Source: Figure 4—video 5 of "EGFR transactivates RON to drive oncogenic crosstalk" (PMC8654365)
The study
The authors use imaging, biochemistry and receptor mutants in human cell lines to ask whether and how EGFR and RON communicate.

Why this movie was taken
It is an example of simultaneous two-colour single-particle tracking on live A431 carcinoma cells (endogenous EGFR, stably expressing HA-tagged RON). Quantum dots (QDs) mark single receptors on the apical surface: green is QD605-EGF, marking ligand-bound EGFR; magenta is QD655 on a monovalent anti-HA Fab, marking RON. This follows the movie captions and methods; one figure legend swaps the QD colours, so the assignment is slightly unsure. QD-EGF was added at 50 pM; only labelled receptors are visible. Widefield, 34–36 °C, 20 frames per second. One panel, a cropped region about 3.3 µm wide, axes in µm, clock in seconds at top left (32.50 to 40.15 s). A coloured tail shows a QD's previous 10 localizations. Brightness and contrast were enhanced.

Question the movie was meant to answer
How do the positions and movements of the labelled EGFR and RON relate to each other over time?

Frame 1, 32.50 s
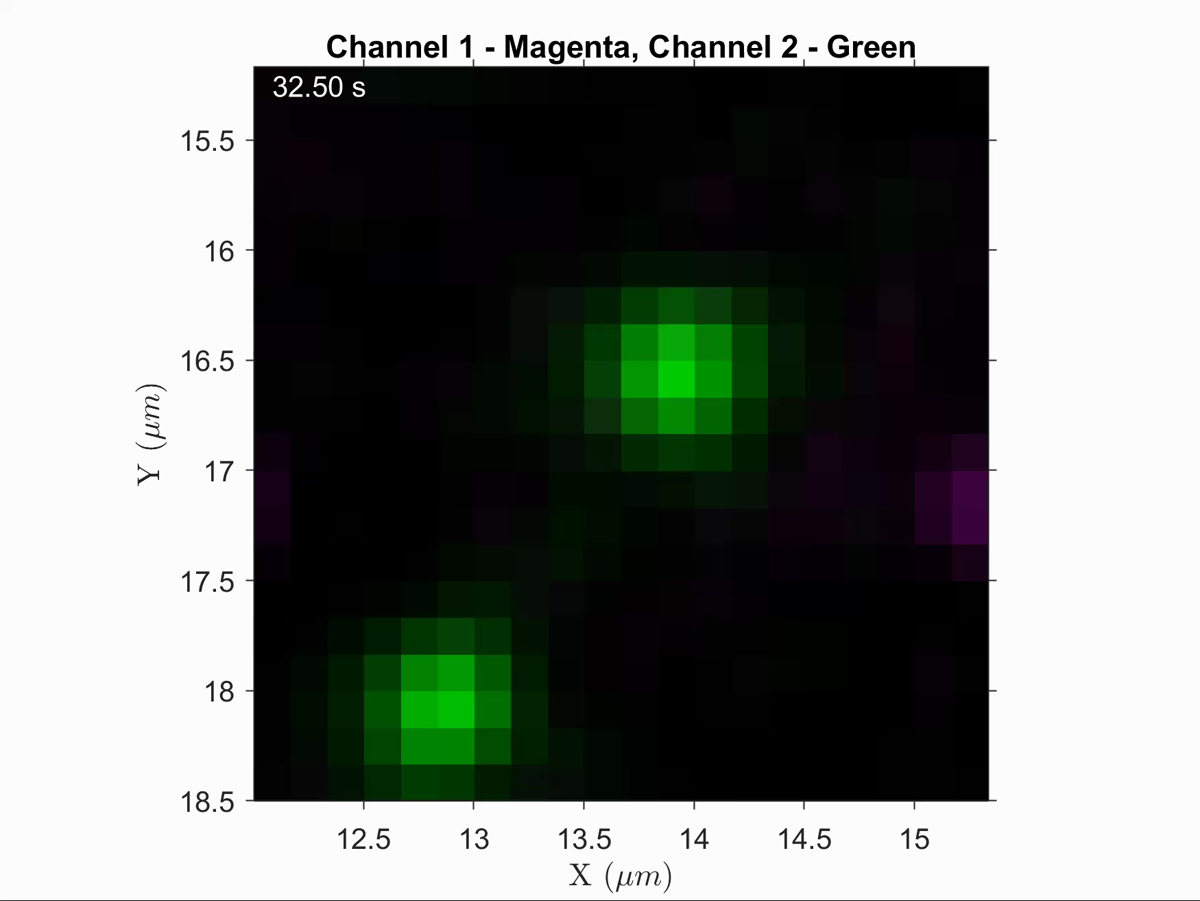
Two receptor tyrosine kinases share the apical membrane of this A431 cell: EGFR, which these cells make in abundance, and RON, which has been added as an HA-tagged protein. From other work, EGF opens EGFR's extracellular region so that two receptors can pair and their kinase domains activate each other. RON belongs to the MET family and has its own ligand, MSP. Receptors diffuse in the membrane, slowed by the cortical actin network, by partners and by larger complexes. If EGFR and RON form a complex, a labelled pair should stay together and move as one for longer than a chance encounter would last.

At this moment no such pair is visible. Two EGF-bound EGFRs sit about 1.9 µm apart, each a compact spot whose width is set by diffraction, far larger than the receptor. One RON is partly visible at the edge of the region, roughly 1.5 µm from the nearer EGFR and much too far for contact; the faint patch at the opposite edge is probably its image wrapped round by processing. No trajectory tails are drawn yet, so mobility cannot be judged. At 50 pM QD-EGF, few receptors are tagged, so the dark membrane between them probably holds many unlabelled EGFR and RON, and either EGFR could already have an unseen partner.

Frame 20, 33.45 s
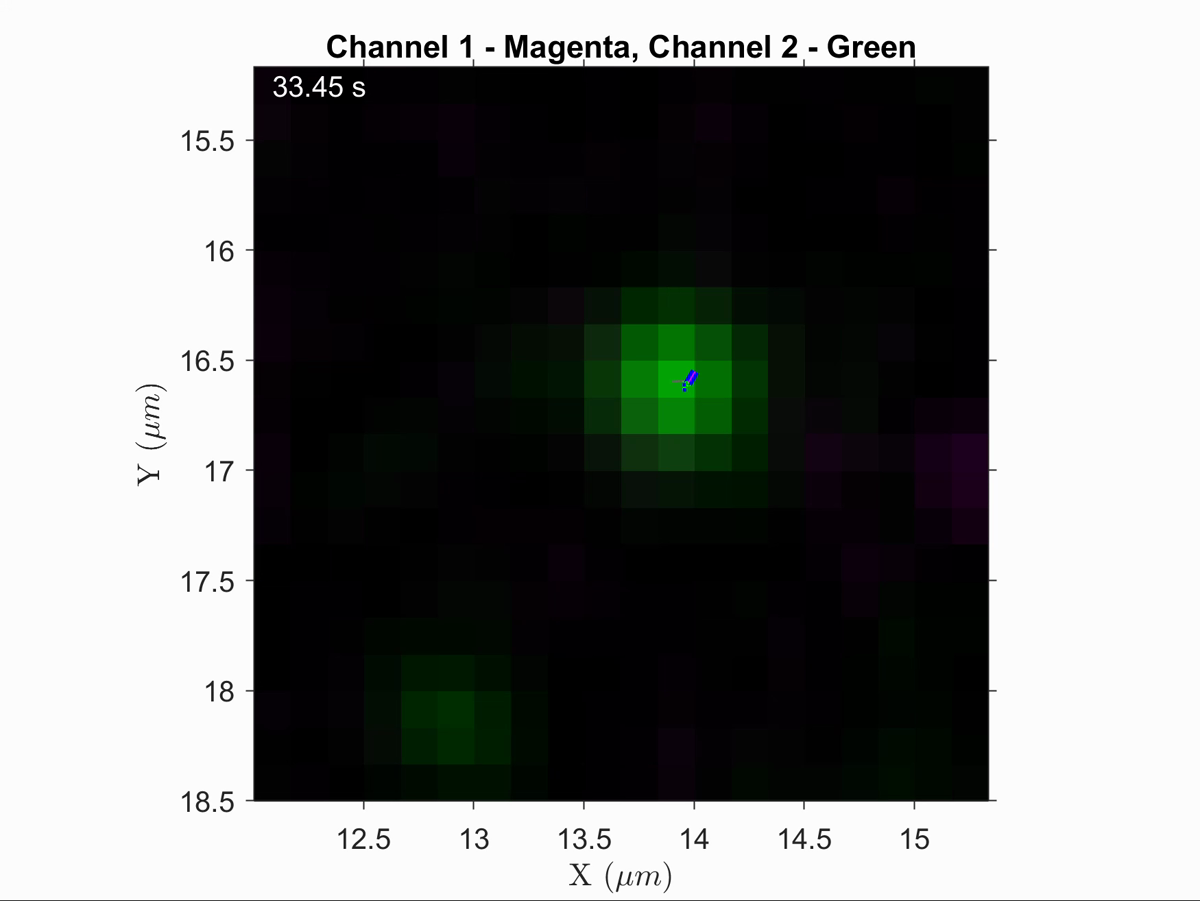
A labelled RON now appears at the same place as the upper EGF-bound EGFR, which makes this a candidate complex. RON's signal lies within about 0.1 µm of that EGFR at 32.90–33.05 s and again at 33.30–33.40 s, but is nearly or wholly missing in between and gone at 33.45 s. EGFR's signal persists throughout, so constant bleed-through between channels is unlikely. RON is probably staying put while its QD blinks, since no RON spot is seen travelling to or from the site. A faint, diffuse RON signal near this EGFR at about 32.55–32.65 s could be a fast or out-of-focus RON arriving, but it is too weak to follow.

This EGFR barely moves: its spot stays within about 0.05 µm. Single receptors diffusing freely would probably cover several times that in a second, so a complex, a clathrin-coated pit or cortical confinement probably holds it. Overlap within a diffraction-limited spot does not prove contact; continued joint movement would.

The other EGFR dims abruptly after 33.05 s without moving, more likely from QD blinking than internalization.

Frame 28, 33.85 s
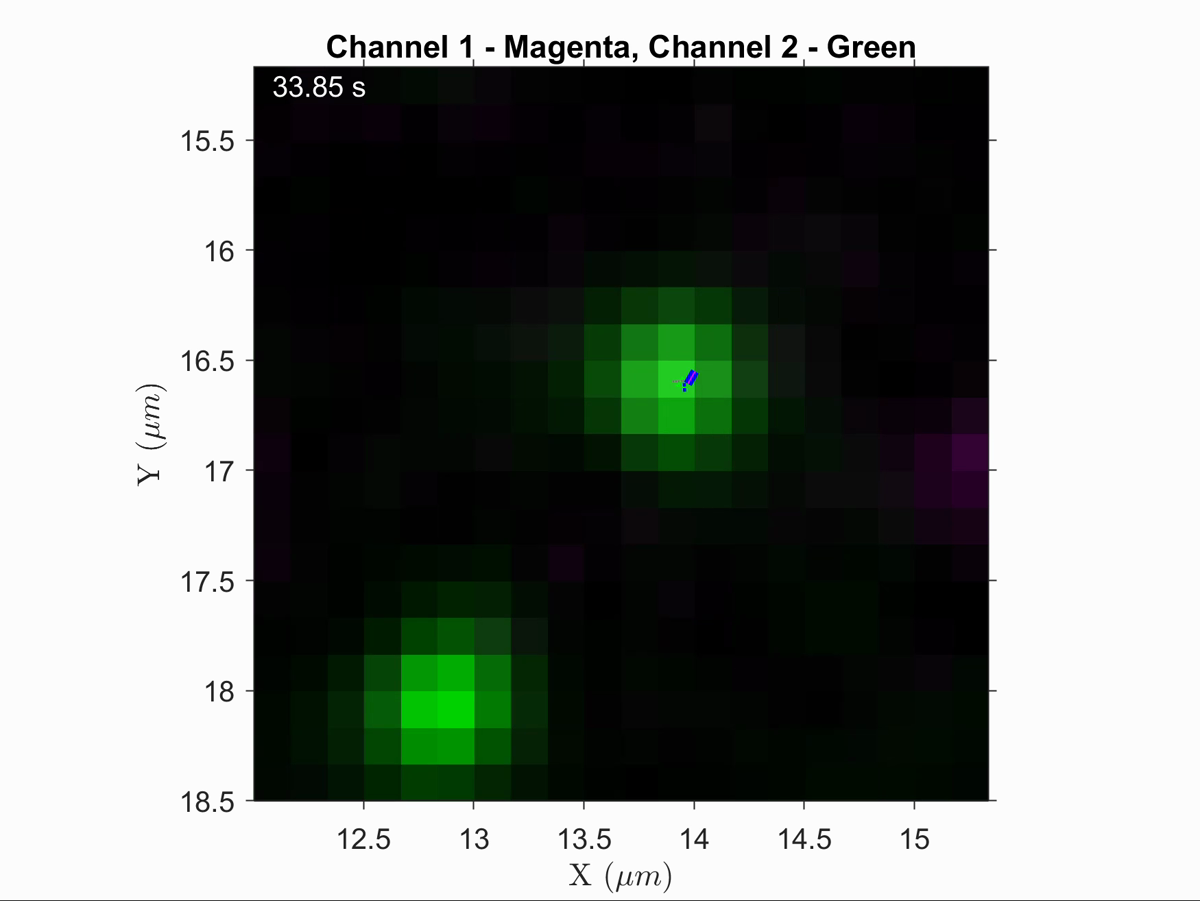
Both EGF-bound EGFRs hold their places over these 0.4 s. The lower one returns to full brightness between 33.75 and 33.85 s where it had dimmed. This supports QD blinking over internalization and suggests that this receptor, too, is confined or part of a slow complex.

The candidate EGFR–RON pair is neither confirmed nor broken. RON's signal is essentially absent from the upper EGFR's site, with at most a trace returning at 33.85 s, and no RON is seen leaving. RON could be bound there with a dark QD, but a dark label can't show joint movement. The other RON, over 1 µm away, flickers in place at the region's edge without approaching.

The thick tail keeps RON's last recorded positions while its label is dark, so it says nothing about movement now. EGFR's low mobility is read from its own spot, which shifts by less than about 0.05 µm.

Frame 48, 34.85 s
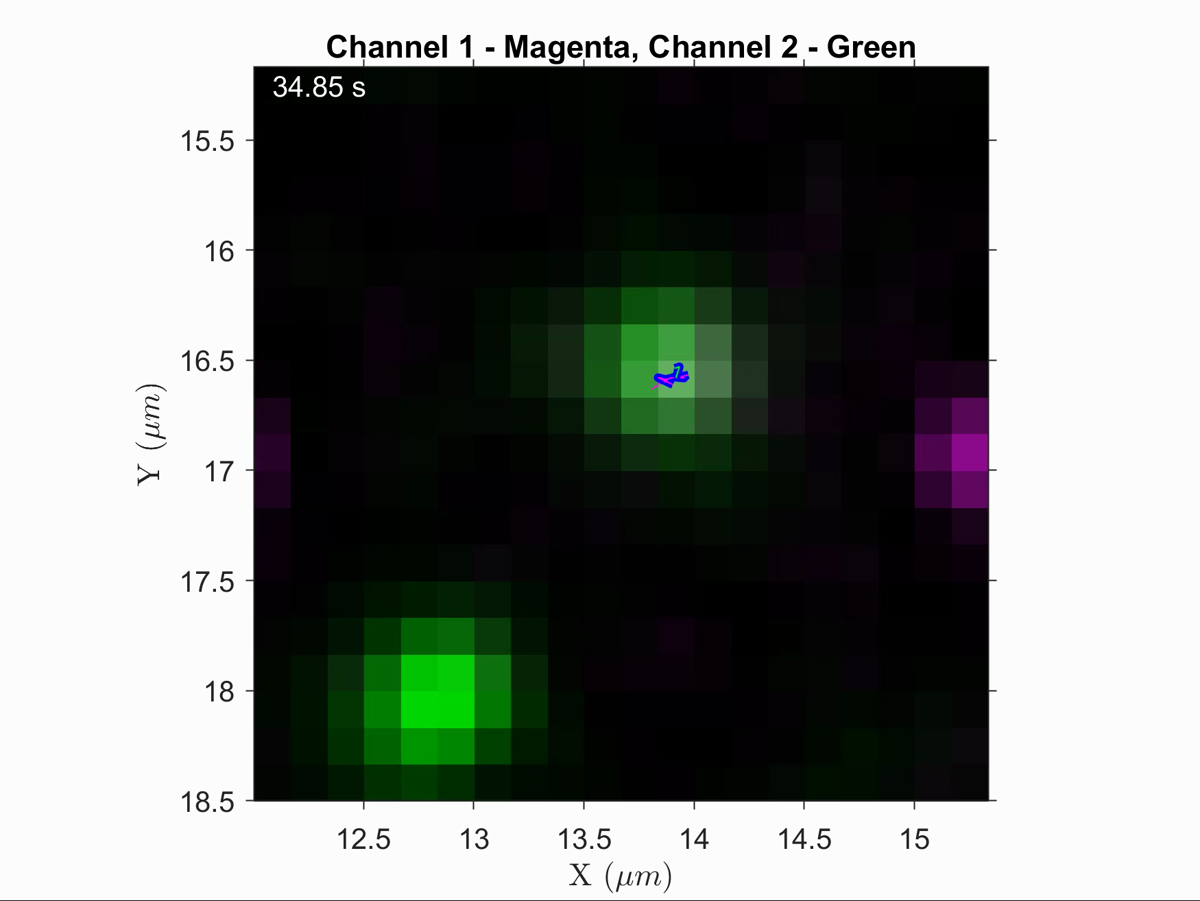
RON's label returns repeatedly to the upper EGF-bound EGFR, which strengthens the case for a lasting association. Its signal is moderate at 33.90–34.25 s, nearly gone at 34.30–34.40 s, back from 34.45 s, strongest at 34.65–34.80 s and weaker again at 34.85 s, with no RON seen arriving or leaving. One RON with a blinking QD explains this better than several RONs each finding the same spot. The lower EGFR, equally bright or brighter, shows no RON signal, which further argues against bleed-through.

Counting from 32.90 s, the overlap has now recurred over almost 2 s. Two freely diffusing receptors would probably have drifted apart by several tenths of a micrometre. Here RON stays within about 0.1 µm of an almost still EGFR, so both are held locally, either in one complex or in a shared confinement zone. RON shifts from one side of EGFR to the other by about 0.1 µm between 34.45 and 34.70 s. That is more than localization error for so bright a label, but it could still be slack within a complex. EGFR moves too little to show joint motion.

The RON at the region's edge brightens again but remains over 1 µm away.

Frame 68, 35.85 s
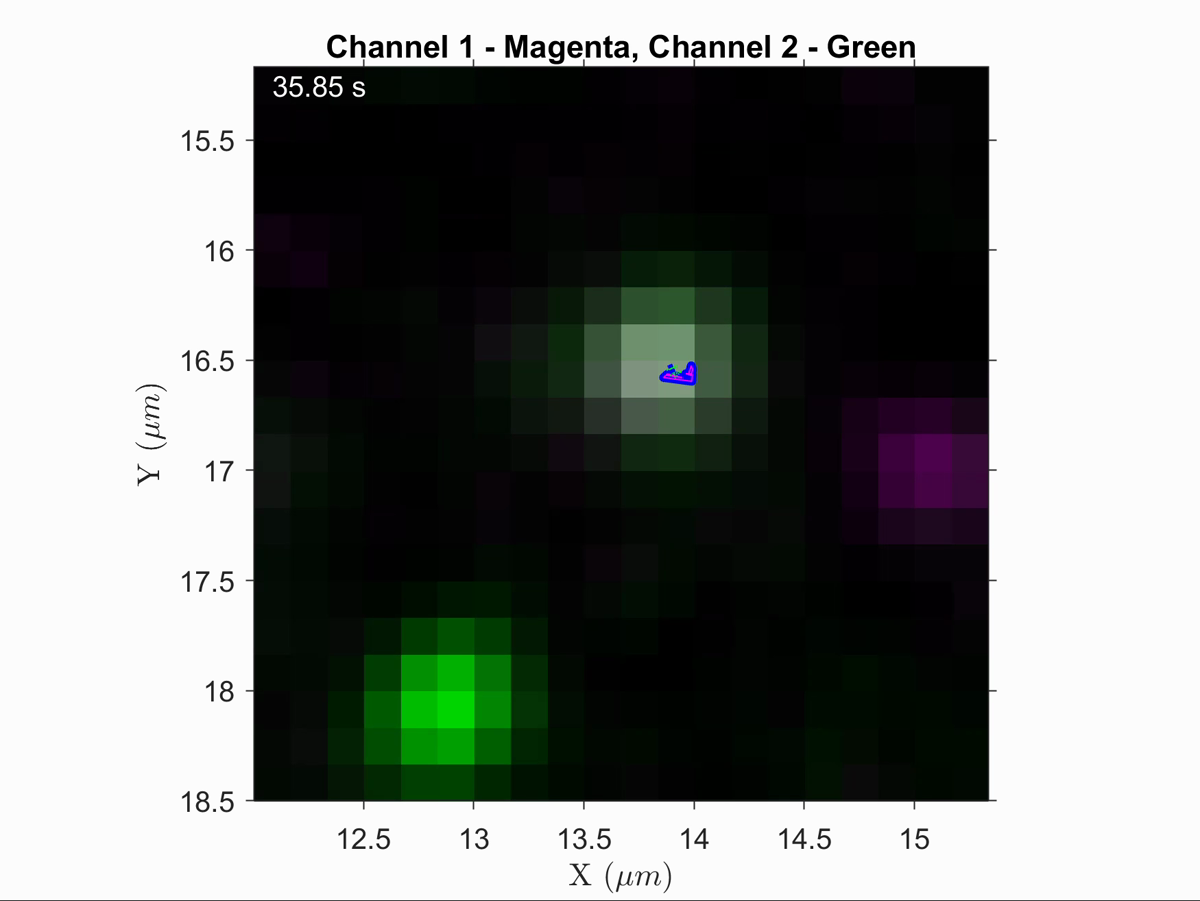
RON and the upper EGF-bound EGFR remain together, extending their recurring overlap to almost 3 s. RON's label is clear from 34.95 to 35.45 s, fades to a trace at 35.50–35.55 s, partly recovers, dips again at 35.75 s and is bright by 35.85 s, always at the site. EGFR's own label dips to about half at 35.25 s while RON stays bright. One resident RON with a blinking QD still fits best.

Within the overlap, RON sits roughly 0.1 µm to one side of EGFR at 35.00–35.35 s, steps back at 35.40 s and lies nearly on top of it at 35.85 s. With the label this bright, the lean lasts too long and is too large for localization error alone. RON therefore seems to shift slightly beside a steadier EGFR, inside a shared confinement zone or through slack in a larger complex, so direct binding remains unproven.

The neighbouring RON dims and by 35.85 s appears about 0.1–0.2 µm further inward, still about 1.4 µm from the pair. Its spot is cut by the region's edge, so this is only weak evidence that RON is mobile elsewhere on this membrane. The lower EGFR stays in place without a visible RON.

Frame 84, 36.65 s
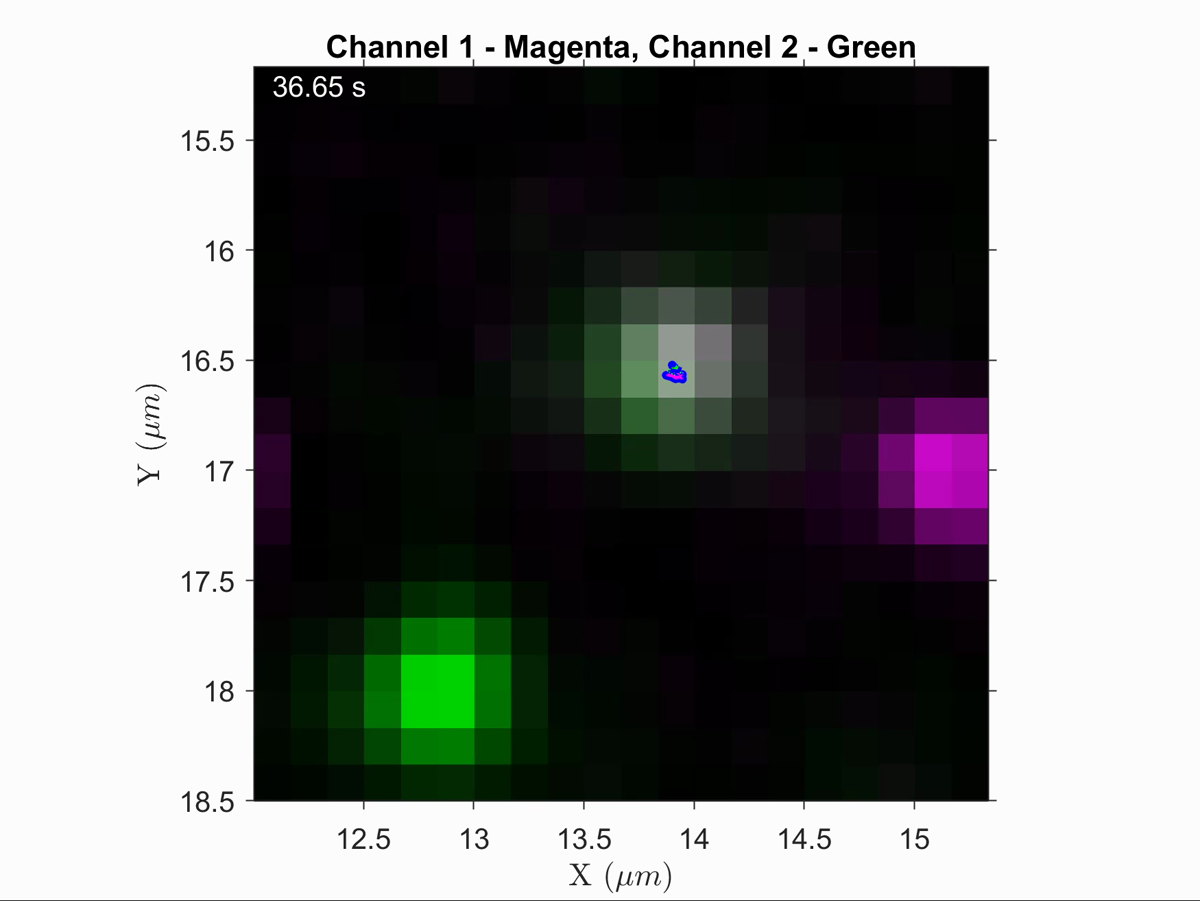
RON and the upper EGF-bound EGFR stay together, and their recurring overlap now spans more than 3.7 s. RON's label nearly goes dark at 36.00 s, returns strongly at 36.10 s, then is present in every frame through 36.65 s, a more continuous stretch of overlap than earlier ones. RON lies within about 0.1 µm of EGFR throughout, nearly on top of it for most of this stretch and with no progressive separation. This fits a held pair, though small movements inside a shared confinement zone remain possible. EGFR stays within about 0.05 µm for most of the stretch, so there is still too little travel to test for joint motion.

The neighbouring RON brightens sharply by 36.50 s, probably from QD blinking, while remaining about 1.4 µm from the pair. It has made no lasting move inward, so its earlier shift was probably local wandering, or error in a spot cut by the region's edge. The lower EGFR stays in place without visible RON.

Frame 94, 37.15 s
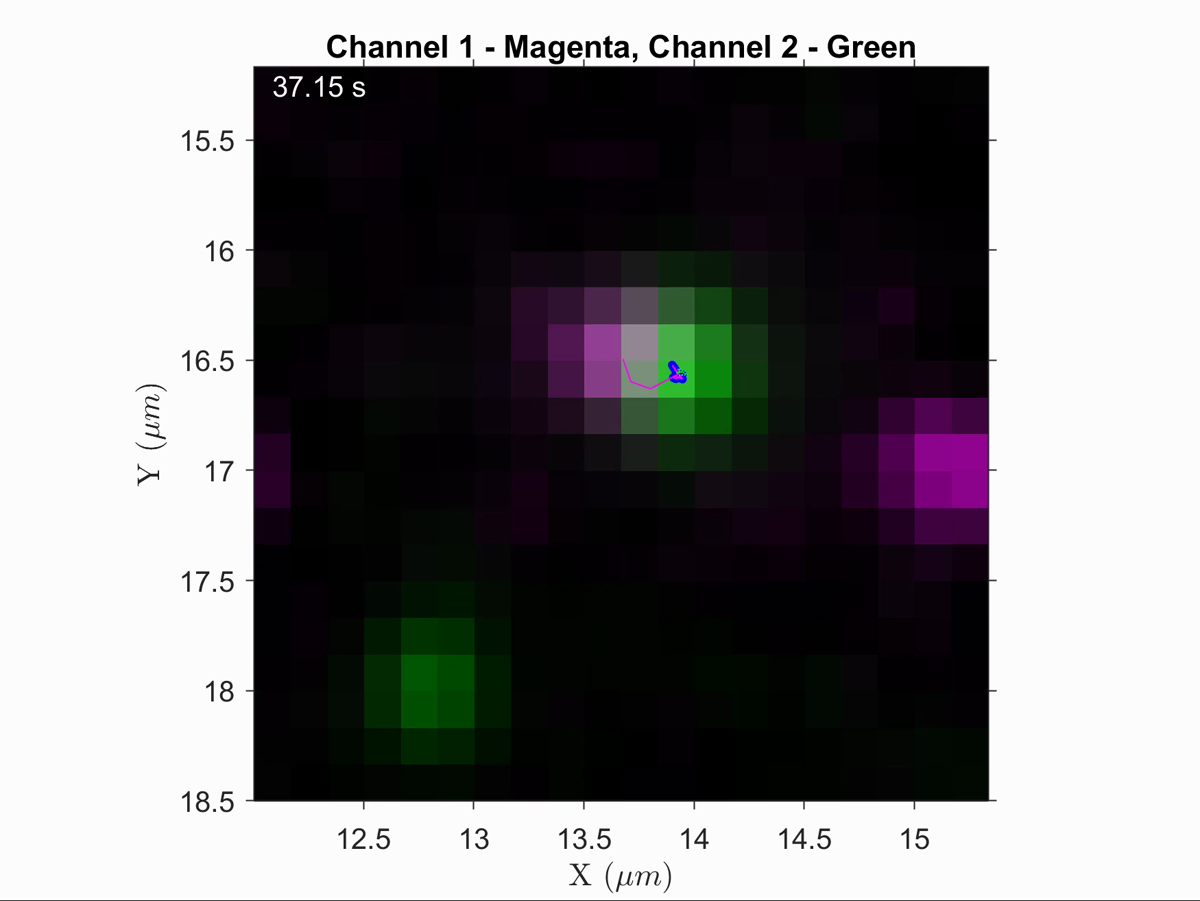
RON now moves off the upper EGF-bound EGFR, the first directional separation after about 4 s of recurring overlap. The two receptors still coincide at 36.95 s, but RON makes a single step of nearly 0.2 µm to one side by 37.00 s, then moves more slowly and lies roughly 0.25 µm from EGFR at 37.15 s. This exceeds the earlier 0.1 µm shifts, persists over four frames, and is too far for direct contact or for a flexible QD-Fab tether.

EGFR stays put within about 0.05 µm, so RON was not what held it there; an unseen EGFR partner, a larger complex or the cortical actin could do that. RON's sudden gain in mobility fits release from a complex, though escape from a shared confinement zone is possible, and RON may yet return. A new thin track follows RON away from the compact mark that remains at EGFR.

The lower EGFR dims in place, probably blinking again.

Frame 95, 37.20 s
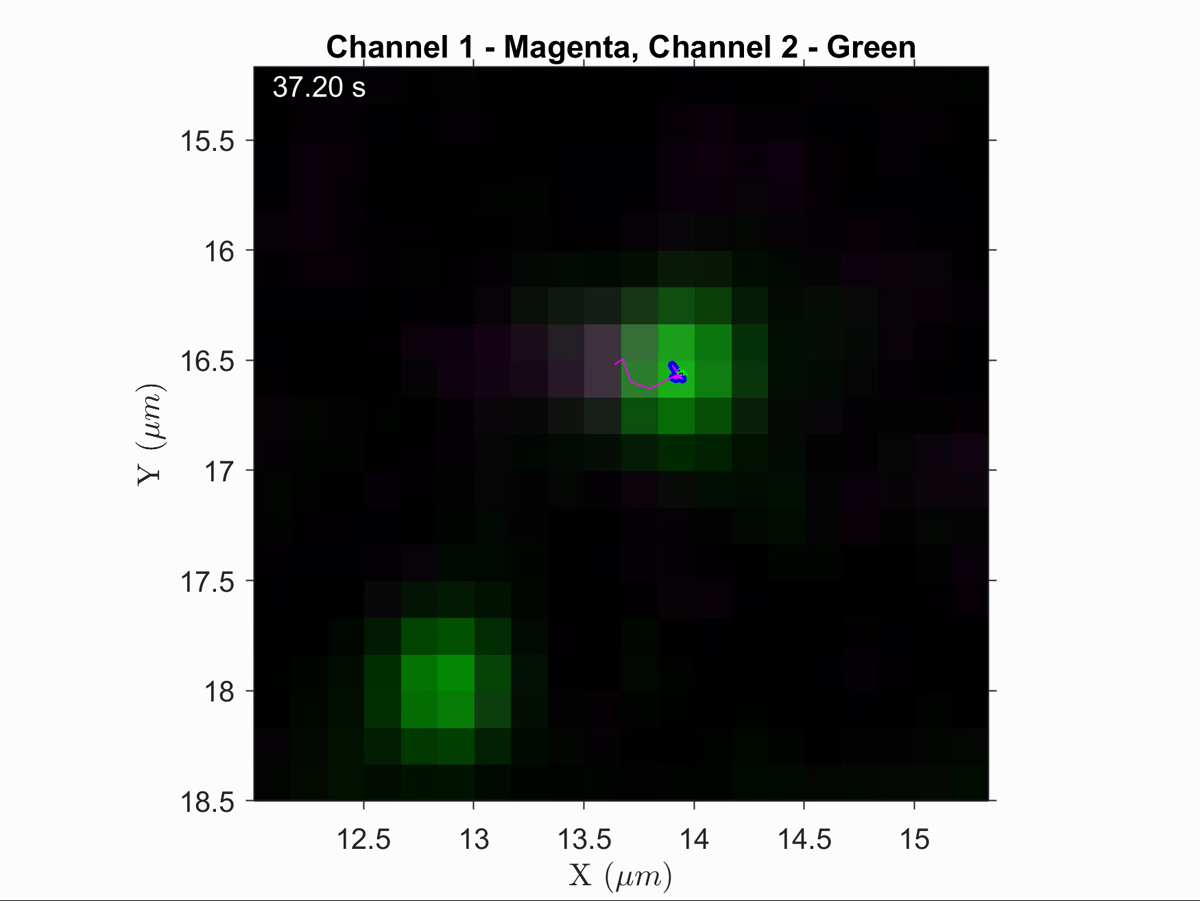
RON stays separated from the upper EGF-bound EGFR 50 ms later. RON's track gains one more short step, of roughly 0.05 µm, and ends about 0.3 µm from EGFR. This step is small and near localization error for so dim a label, so it supports the separation without showing that RON is still speeding away. RON's label also dims sharply, leaving a faint smear on the side away from EGFR. The QD probably blinked during the exposure, though fast movement could add to the blur. If RON now goes dark, its fate will be hard to follow.

EGFR has not followed RON, so whatever holds it locally outlasts the separation. The neighbouring RON goes dark and the lower EGFR brightens in place within this single frame, both typical of QD blinking.

The thick outline encloses stretches of both receptors' tracks only from the time they overlapped, and RON's new steps lack it, so it probably marks when the pair was scored as associated.

